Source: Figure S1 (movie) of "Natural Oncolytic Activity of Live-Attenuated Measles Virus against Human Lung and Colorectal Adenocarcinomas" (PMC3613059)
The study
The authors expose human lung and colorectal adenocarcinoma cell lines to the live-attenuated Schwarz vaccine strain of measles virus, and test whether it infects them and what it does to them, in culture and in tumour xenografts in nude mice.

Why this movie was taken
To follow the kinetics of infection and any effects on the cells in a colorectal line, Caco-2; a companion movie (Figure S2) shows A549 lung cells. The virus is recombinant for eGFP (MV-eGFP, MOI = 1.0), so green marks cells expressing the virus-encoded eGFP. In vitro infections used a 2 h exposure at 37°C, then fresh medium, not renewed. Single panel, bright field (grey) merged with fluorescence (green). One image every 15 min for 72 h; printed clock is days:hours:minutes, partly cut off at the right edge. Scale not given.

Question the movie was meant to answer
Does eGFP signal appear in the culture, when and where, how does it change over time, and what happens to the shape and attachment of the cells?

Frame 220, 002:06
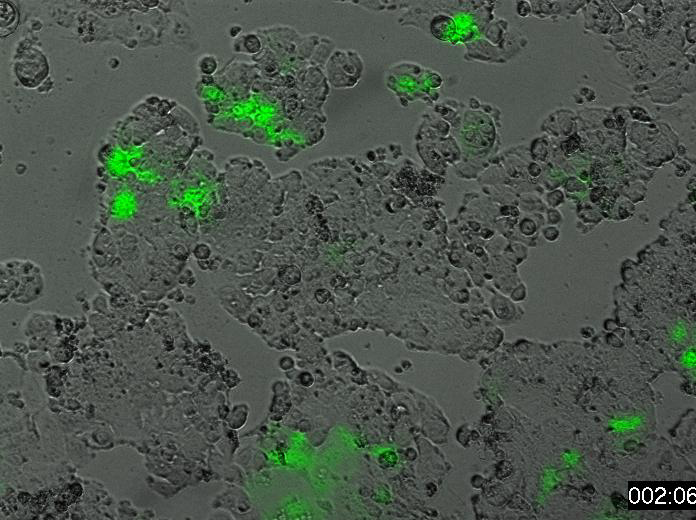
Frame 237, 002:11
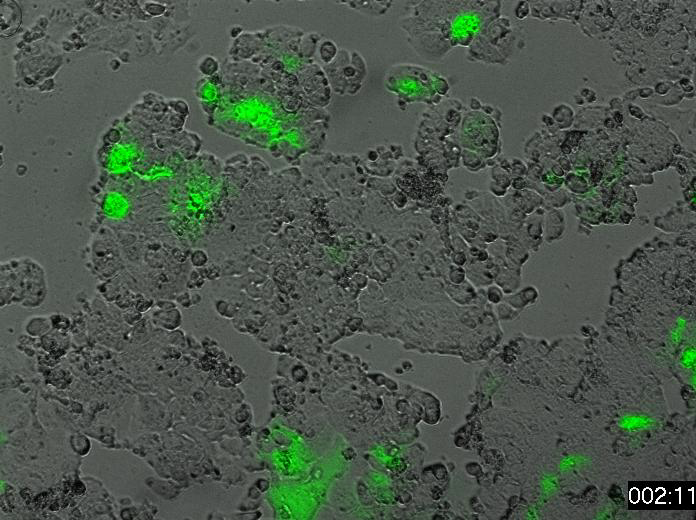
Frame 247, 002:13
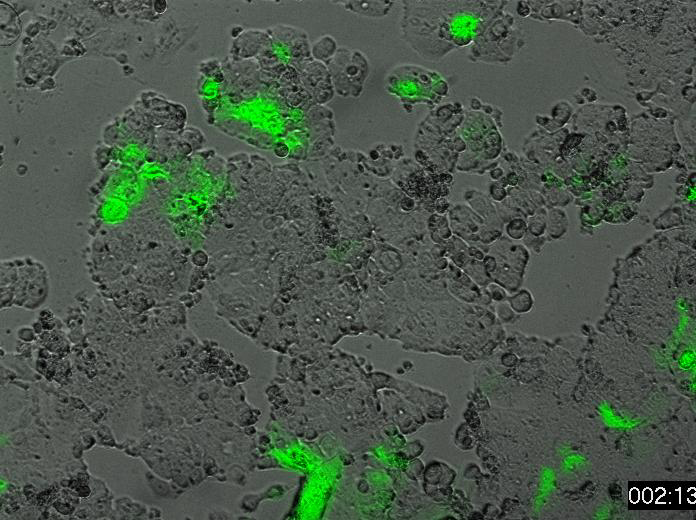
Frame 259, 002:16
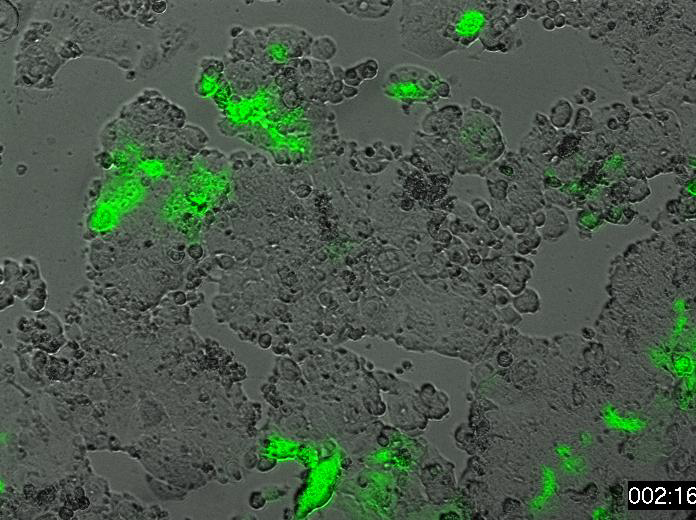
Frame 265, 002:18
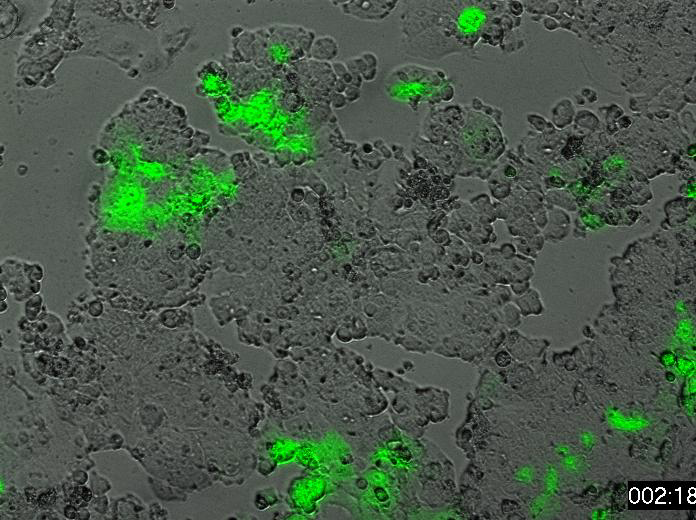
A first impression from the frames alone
Infected cells contract, then re-spread, in two separate islands. Seen: the left island's lower focus compacts by about 54 h, stays compact to about 59 h, then becomes a broad diffuse area by 65 to 66 h. The lower central patch contracts into a strap from about 57 h, rounds up by 66 h, then flattens again by about 68 h. Inference: infected cells or syncytia may cycle through an actomyosin-driven contraction that later relaxes, or fusion with a less tense neighbour may release it. This rivals the pore reading, because re-spreading alone would spread reporter quickly. It also makes compaction a poor sign of death.

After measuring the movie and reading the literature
Two balled-up measles-infected cell masses spread again
In two islands of colon-cancer cells, a measles-infected green mass pulled itself into a tight ball or strap for hours and then flattened again at about the time green protein appeared in a cell beside it, while four other compact infected masses in the same movie did not clearly flatten.

The cause could not be tested here: there is no membrane or actin label, no inhibitor and no uninfected movie. One internal test also went against a simple reading. Of six compact infected foci in this Caco-2 movie, only two clearly re-spread, and at least two that stayed compact lay against green neighbours. What follows concerns the two that did.

In the left island an infected focus tightens at about 54 h. Area falls and brightness rises while total green is kept, so it compacted without losing its contents. It stays a ball until 64.5 h, later than the first reader thought; the change at 60.5 h is the upper focus emptying into a cell between the two. At 64.75 h a dark patch beside the ball goes from 18 to 63 grey levels in one frame, and the ball's core falls from 193 to 56 over five frames. This is the largest local jump of the last 22 hours, though only just, and gain exceeds loss twofold.

In the lower island a broad green sheet contracts to a strap from 58 to 61.5 h, crumples at 65 h, becomes a ball, and flattens by 69 h. A patch above it gains most of its green before most of the flattening. This cell is cut by the frame edge and its total dips before recovering.

Drift, repeated frames, saturation and focus do not explain these events.

Fusion-coupled release is my best explanation, at about even odds on the left and less below: a contracted mass joins a flat neighbour and loses its compact form. Against it, ball and middle cell may have joined hours earlier, and a sphere with little or no green flattens in 1.5 h with no transfer, so plain re-adhesion is a close rival. Fusion contact is not sufficient. In the A549 movie the one contracted syncytium measured stayed compact for about 7 h. Actomyosin is inference, and cycling is not seen.

The paper reports fusion and eventual detachment read as death, and I found no reversal in its text or Figure 1. The nearest known result is vaccinia, whose infected cells contract and re-spread; measles causes brief retraction at entry and passes green quickly between cells. What is left is a late reversal in two foci, a new case of known behaviour. For these two, a compact shape was not a sign of prompt death.

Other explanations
1. Cell-autonomous relaxation and re-adhesion: about 30% left, 45% lower. For: lower ball flattens gradually over 2 h; a sphere with little or no green near (437,45) flattens within about 1.5 h (frames 224-230) without turning green, 1 of 1 such sphere followed. Against: left ball is lost in a few frames with transfer into a neighbour. Only a labelled or drug-treated culture would separate these.
2. The contracted cell dies and other cells occupy the area: about 7%. Against: total green does not fall in the left island and no debris is seen. The lower total does fall, from 423,540 (frame 246) to 314,264 (frame 262), before recovering, so some loss or outflow past the frame edge is possible there.
3. Mitotic rounding: under 5%. Ten hours is too long, no cleavage seen, a strap is not a mitotic shape.
4. Focus, drift or display artefact: under 3%. Height change may inflate brightness of compact forms.
5. Small pores passing green without full fusion: about 10% left; explains transfer, not loss of the ball's outline.

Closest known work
Nearest: PMC5425256 (opened, passages). Vaccinia makes HeLa cells contract and bleb, peaking about 3 h 40 min after infection, then re-spread, through F11, RhoC and ROCK. Same: reversible, non-lethal contraction of infected cells. Differs: poxvirus, early, no fusion.
PMC5355598 (opened, passages): measles on A549-SLAMF1 cells causes retraction and blebbing that resolve by 60 min; RhoA-ROCK-myosin II involved. Same virus; differs in being at entry and SLAMF1-dependent, whereas the source paper found no SLAM on its lines.
PMC6879720 (opened, passages): measles GFP flows rapidly into adjacent airway cells; fusion pores expand to syncytia in immortalised monolayers. Same transfer; no contraction or re-spreading.
PMC11852777 (opened, passages): live extrusion of viable measles infectious centres, with neighbour actomyosin contraction. Same: detachment is not death; no re-spreading.
Left as new: late (53-69 h) reversal of compaction in 2 measles-infected Caco-2 foci, timed with transfer to a neighbour.

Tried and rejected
Drift and saturation, repeated frames, sharpness or brightness change: none explains the events. Near-coincidence of both islands at frames 260-262 checked as a global disturbance: none found, treated as chance. Reader's 59 h end of compaction rejected (upper focus at 60.5 h confused with the ball, which lasts to 64.5 h). 'Cycling' rejected: one round each. My earlier version counted one compact focus against two; a wider look found four that did not clearly re-spread, and the claim and its probability were lowered. The late rise beside the top cell (0.9 to 12.8) is a separate green cell nearing from the lower left, not visible transfer. The first fixed box for the top cell was badly placed and replaced. The automatic compact-object tracker also returned bright fragments, so the count of six is by eye. A549 jump search: the events inspected were a compacting syncytium and a cluster of rounding, blebbing cells, neither seen to re-spread. Ten searches found no report of re-spreading measles syncytia; open papers only.

